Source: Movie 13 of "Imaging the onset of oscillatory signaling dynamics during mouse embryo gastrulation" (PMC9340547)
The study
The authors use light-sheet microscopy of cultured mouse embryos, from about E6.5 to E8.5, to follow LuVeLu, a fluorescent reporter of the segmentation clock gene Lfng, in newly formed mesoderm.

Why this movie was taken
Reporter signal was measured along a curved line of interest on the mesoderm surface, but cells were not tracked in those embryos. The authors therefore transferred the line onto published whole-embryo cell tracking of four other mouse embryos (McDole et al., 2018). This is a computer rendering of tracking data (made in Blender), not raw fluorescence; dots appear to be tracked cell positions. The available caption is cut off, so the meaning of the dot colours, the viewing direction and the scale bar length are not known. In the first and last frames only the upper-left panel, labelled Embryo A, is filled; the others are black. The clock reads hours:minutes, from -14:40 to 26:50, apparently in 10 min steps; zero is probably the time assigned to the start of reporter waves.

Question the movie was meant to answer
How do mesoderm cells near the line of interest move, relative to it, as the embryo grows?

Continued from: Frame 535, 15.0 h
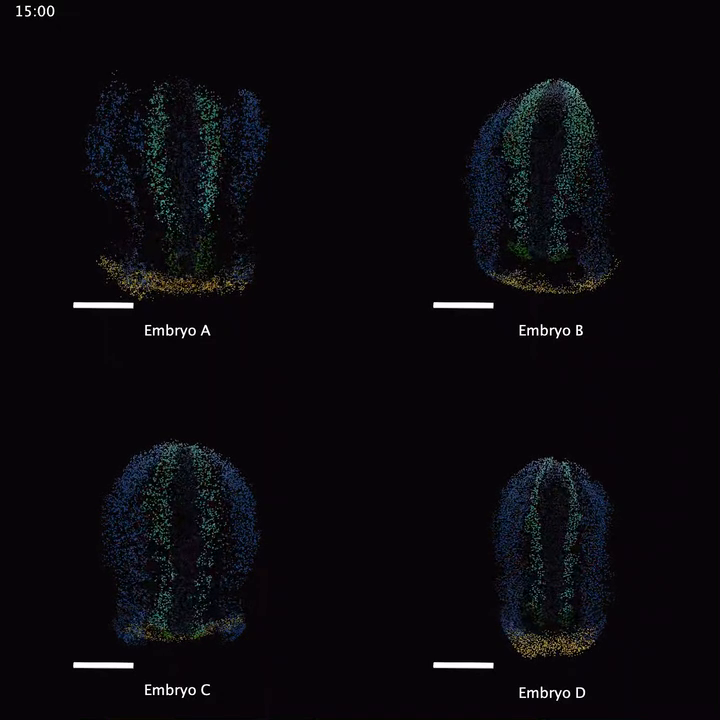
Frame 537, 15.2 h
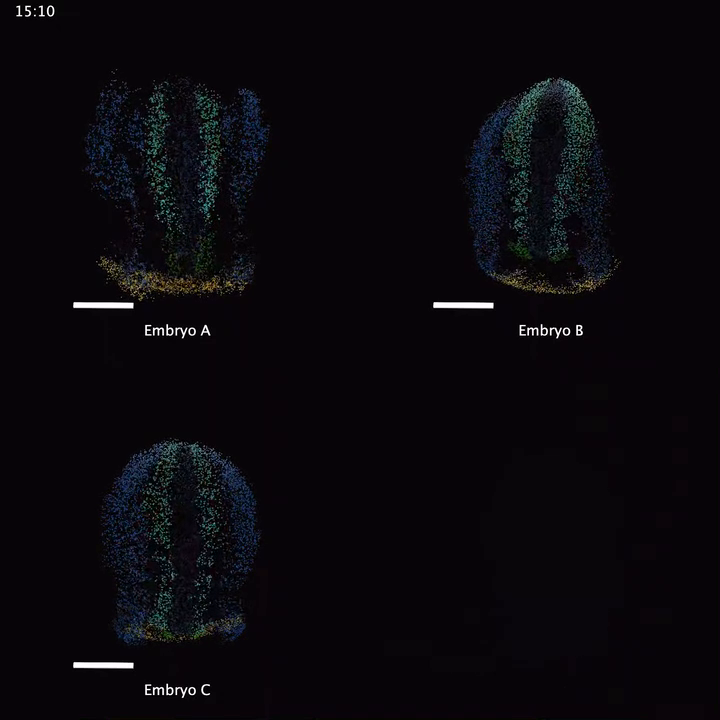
Embryo D drops out because its tracking record ends on the shared clock, about 20 h after it began; its cells neither die nor disperse. The mesoderm in A, B and C holds its arrangement, with at most a slight advance at the probable posterior end, as expected over ten minutes.

D's final state shows long, slender limbs of the central group that still approach each other at the probable posterior end, nearly even flanks and a thick crescent beyond the limb tips. A small paired group sits beside those tips, as in A and B, so this subdivision is not peculiar to those two embryos. D had the earliest clear limbs, yet it ends without visible somite boundaries, perhaps because the dots mark cell positions too coarsely to show them.

D's record covers the whole probable measurement window, so the four-embryo comparison of flow around the line stands. Later elongation can be compared in only three embryos.

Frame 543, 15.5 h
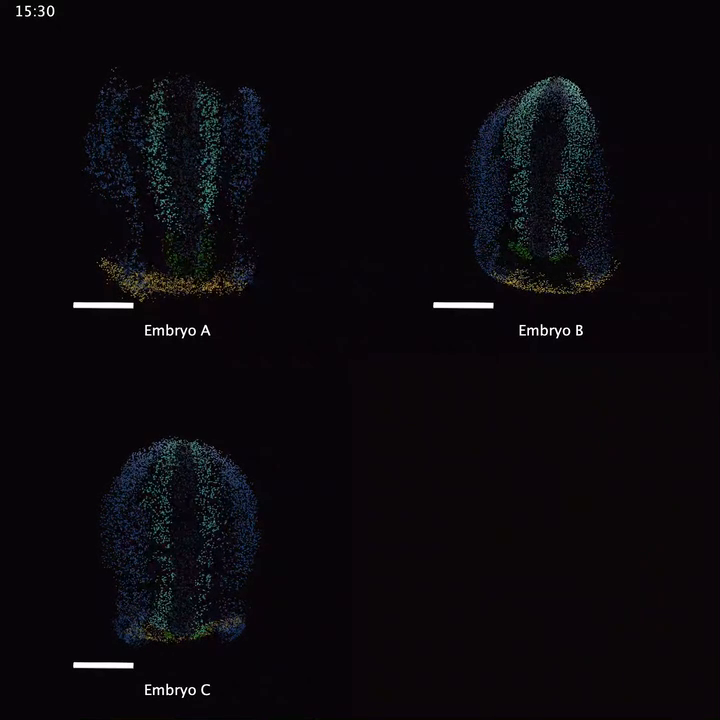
The mesoderm in A, B and C keeps its arrangement over these 20 minutes, with paired limbs, flanks, small paired groups and crescent all in place. The probable posterior end advances by at most about 1% of embryo length in each, while the crescent stays put. That is close to the limit of what can be seen, but it is about what the preceding rate of 5 to 8% in 1.7 h predicts, so slow axial elongation probably continues, supplied from the streak and by intercalation.

Twenty minutes is only about a sixth of a mouse clock cycle of roughly two hours, too short for a new somite's worth of tissue to be expected, and no cells visibly cross between groups. D's absence is still just the end of its record.

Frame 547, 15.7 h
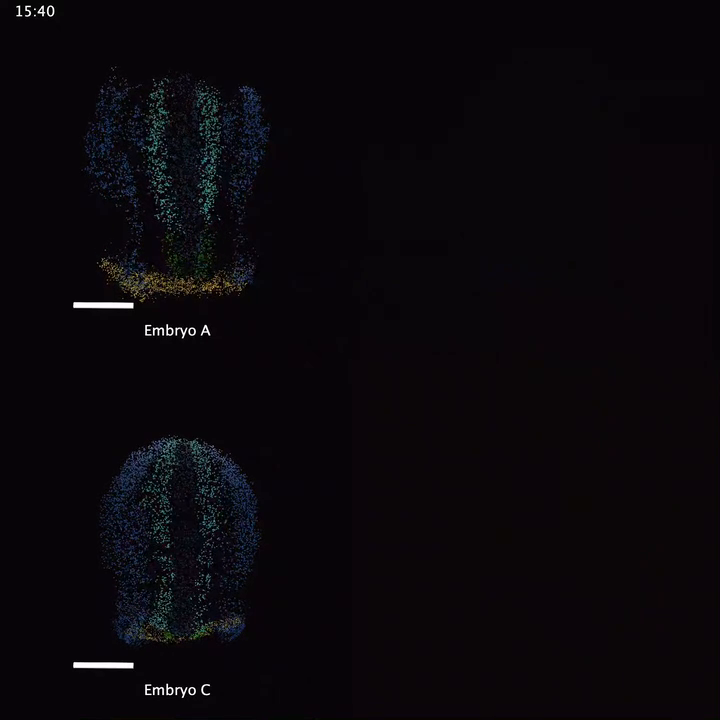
Embryo B leaves the comparison because its tracking record ends, about 22 h after it began; all its cells vanish at once, so this is neither death nor dispersal. The mesoderm in A and C keeps its arrangement, with at most a slight posterior advance in C, as expected over ten minutes.

In its last view, B's central-group limbs join in an arch around the probable posterior end, whereas those of A and C stay apart. If the limbs are paraxial mesoderm, the arch may mark where streak-derived progenitors feed both sides, though tilt could bring it into view. B's flanks remain lopsided, so that asymmetry persisted throughout its record.

B's midline contains many faintly marked cells, so it is probably axial or neural tissue left unemphasised. B also covered the whole probable measurement window, so only later elongation loses a witness.

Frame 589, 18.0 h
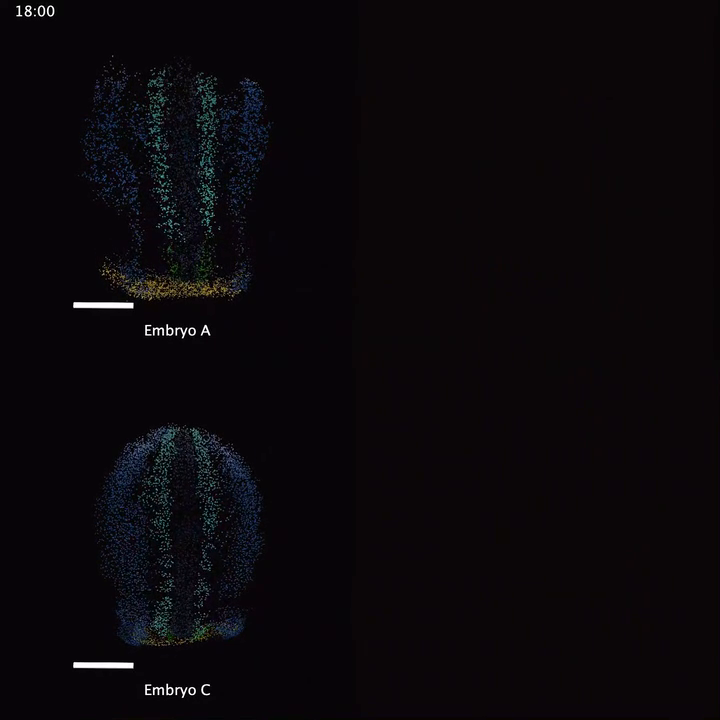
The mesoderm in A and C keeps lengthening along the axis, perhaps a little more slowly than before: about 5% in A and 7% in C over 2.3 h, with only a few per cent of widening. The advance is gradual and again mostly at the probable posterior end, as expected from continued supply and intercalation.

A's anterior end now behaves differently. The central-group limbs also extend toward the crescent, so they lengthen by about 15%, while the small paired group becomes shorter and sparser and the crescent stays put. The earlier widening between limbs and crescent has therefore reversed there. If this is the head region, forming head folds and foregut may be tucking anterior mesoderm under or edge-on to the view, though cells moving forward within the limbs could contribute.

C's limbs break up toward the crescent into small clusters on both sides. The gaps between them lie at nearly matching levels left and right, about a third of a scale bar apart, and persist through the interval, moving with the tissue. Patchy tracking would not be expected to leave matched, lasting gaps, so early somites are the likelier reading; the dots carry no marker of segmentation, so this remains an inference.

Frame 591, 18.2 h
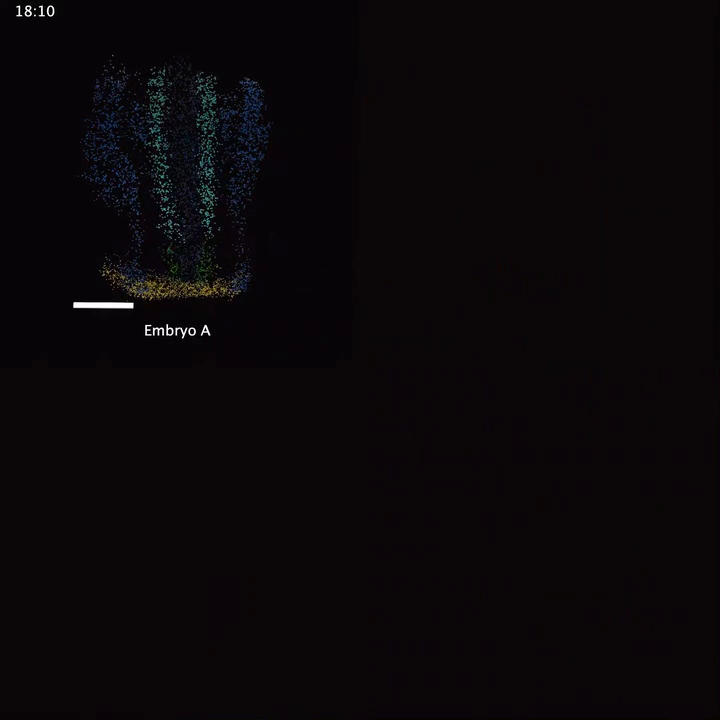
Embryo C leaves the comparison because its tracking record ends, about 28 h after it began; all its cells vanish together, so the embryo neither dies nor falls apart. The mesoderm in A keeps its arrangement, with no resolvable advance at the probable posterior end, as expected over ten minutes.

C's last view shows limbs that curve toward each other at that end without joining, and faintly marked cells filling the midline, as in B. Its small paired group lies pressed against a thin crescent, with the limbs reaching almost to it. That resembles the shortening seen in A and fits anterior tissue folding under or edge-on, though tilt could do the same. Gaps interrupt both limbs in their anterior half and still line up approximately across the midline, as paired somite boundaries would. Early somites are therefore likely in C at this point, although its record ends before more could form and confirm it.

C also spanned the whole probable measurement window; only A remains to show later elongation, so individual variation can no longer be judged.

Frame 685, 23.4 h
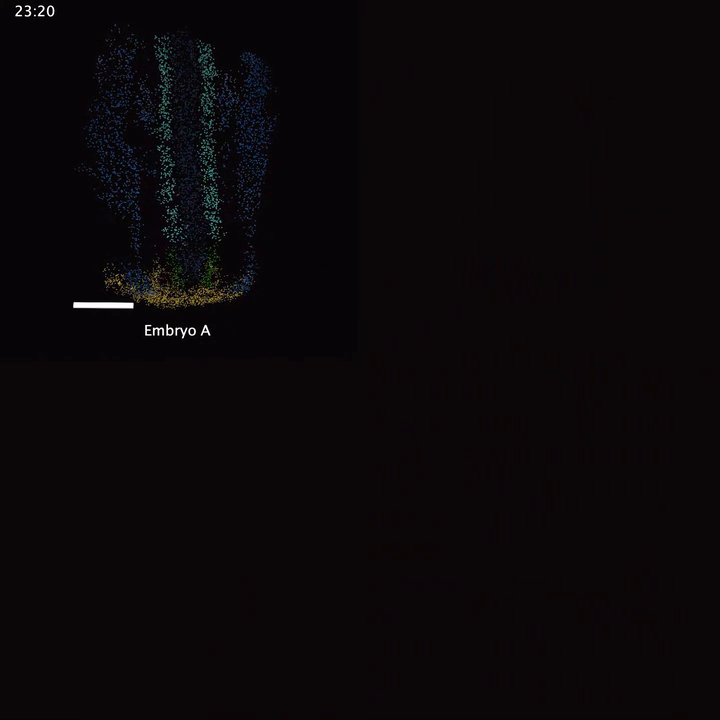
Embryo A's mesoderm keeps extending along the axis, gradually and with no visible pause. The tracked tissue lengthens by about 17% over 5.2 h without measurable widening, so the possible slowing noted in A earlier has not become a clear trend. Most of the advance is again at the probable posterior end, and the central-group limbs advance somewhat farther than the flanks. The limbs lengthen by a fifth or more, become slightly slimmer and run more nearly parallel. That fits cells intercalating toward the axis as new cells join behind, although cell loss from tracking could also thin them.

The anterior end changes more subtly. The limb tips hold their place, the small paired group lengthens slightly, and the crescent bows outward. Some crescent cells now extend alongside the paired group on one side, so the shortening seen before 18 h has partly reversed. Head and heart tissue may be folding there, but tilt could contribute. Narrow gaps begin to appear in both limbs, some at similar levels on the two sides; they could be somite boundaries, but here they are still shallow and uneven.

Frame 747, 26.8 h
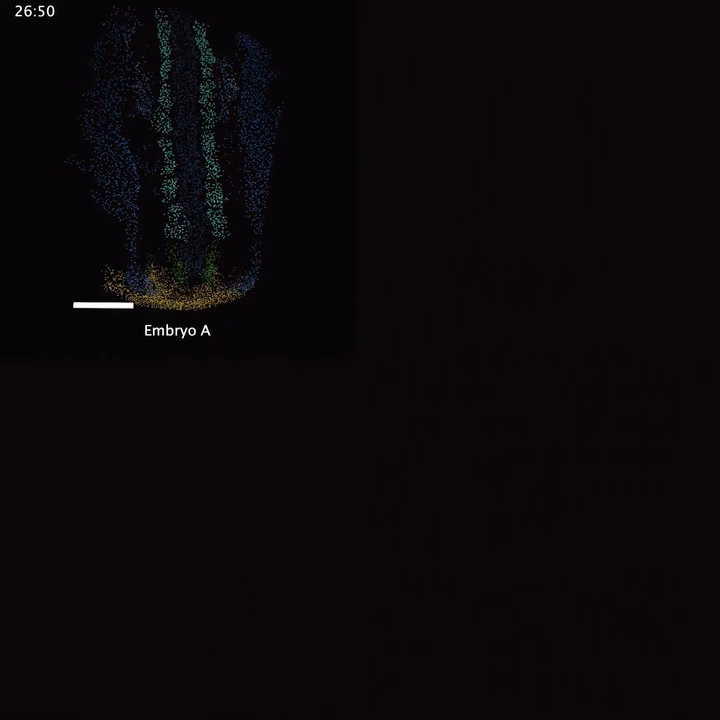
Embryo A's mesoderm is still extending axially when the record ends. Over 3.5 h the central-group limbs lengthen by about a tenth, steadily, almost entirely by advance at the probable posterior end, while their anterior tips barely move. They stay slender, consistent with continued supply from the streak region plus intercalation. One limb advances farther than the other, whose end now leans toward the midline, so growth may be uneven or the embryo slightly turned. The flanks also spread outward.

The clearest anterior change is that the crescent gradually deepens and fills in between the bases of the small paired group, which looks shorter and sparser. If the crescent is cardiac mesoderm, it may be folding toward an early heart tube as the foregut forms, though tilt could stack its cells in projection.

Constrictions divide one limb into distinct clusters, and shallower ones deepen in the other at nearly the same levels, roughly 0.4 of a scale bar apart. They persist and move with the tissue for hours. Matched, regular breaks on both sides are what paired somites would produce, so segmentation is likely at this stage, although no marker reports it. With no lines displayed, this late growth cannot test flow during the measurement.

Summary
Gastrulating mouse embryos supply mesoderm from the posterior streak, and it spreads as bilateral wings and elongates along the body axis. Lfng waves can cross such tissue without carrying cells, so tracked positions separate cell movement from signalling; no reporter is shown here. Embryo A begins as a compact cup at -14.7 h and broadens abruptly from about -7.8 h, still widening quickly at -6.3 h. Between -5.2 and -0.2 h, the central group becomes paired limbs in A, B and C; D already has them when its record begins. Lines of interest appear at 0 h and are gone by 13.4 h. All four embryos grow, increasingly along the axis; from about 7 h most displacement is at the probable posterior end while the crescent stays nearly still. Streak supply plus intercalation probably drives this. D, B and C leave at 15.2, 15.7 and 18.2 h as their records end. A continues to 26.8 h with long, slender limbs, having grown about four and a half times in length.

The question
The movie answers partly. The marked cells always form the same narrow band beside the lines, so the marking is probably reassigned by distance and does not show that the same cells stay. The tissue's own displacement shows that they do not all stay. Mesoderm at the converging end travels with the line, but mesoderm that began at the open ends lies progressively beyond them: by 13.1 h, about a fifth of an arm's length in A, a third in D, half in C and two-thirds or more in B. Cells therefore drift along the line and leave anteriorly as the tissue stretches, slowly enough that little is displaced within one roughly two-hour cycle. The arms also spread away from the tissue sideways, and by 13.1 h D's open ends lie among flanking cells. These are projected tissue movements, not single-cell tracks; three-dimensional trajectories would be needed to confirm the rates.

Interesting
First, A widens by roughly a third in about 80 minutes before -6.5 h, while C grows only gradually. The cup may open suddenly, perhaps with cavity expansion, but reorientation is equally plausible. Distances between neighbouring cells in the original three-dimensional tracks would distinguish strain from rotation.

Second, in A and C the group that later forms the small pair lies beyond the future crescent cells before 0 h, but between limbs and crescent by about 3.7 h; B and D already have the later order by -0.2 h. It could reflect uncurling of the cup or head folding, and projection alone could cause it; confidence is moderate for the swap, low for its cause. Three-dimensional positions, plus Mesp1 lineage labelling and Nkx2-5 staining, would test it and the suspected cardiac identity.

Third, the limbs become segmented-looking: C's from about 13 to 15 h and A's clearly by 26.8 h, with breaks at nearly matching levels on both sides, about 0.3 to 0.4 of a scale bar apart, that persist and move with the tissue. They are probably early somites. Confidence is moderate; compare raw images and stain Uncx or Meox1 at matched stages.

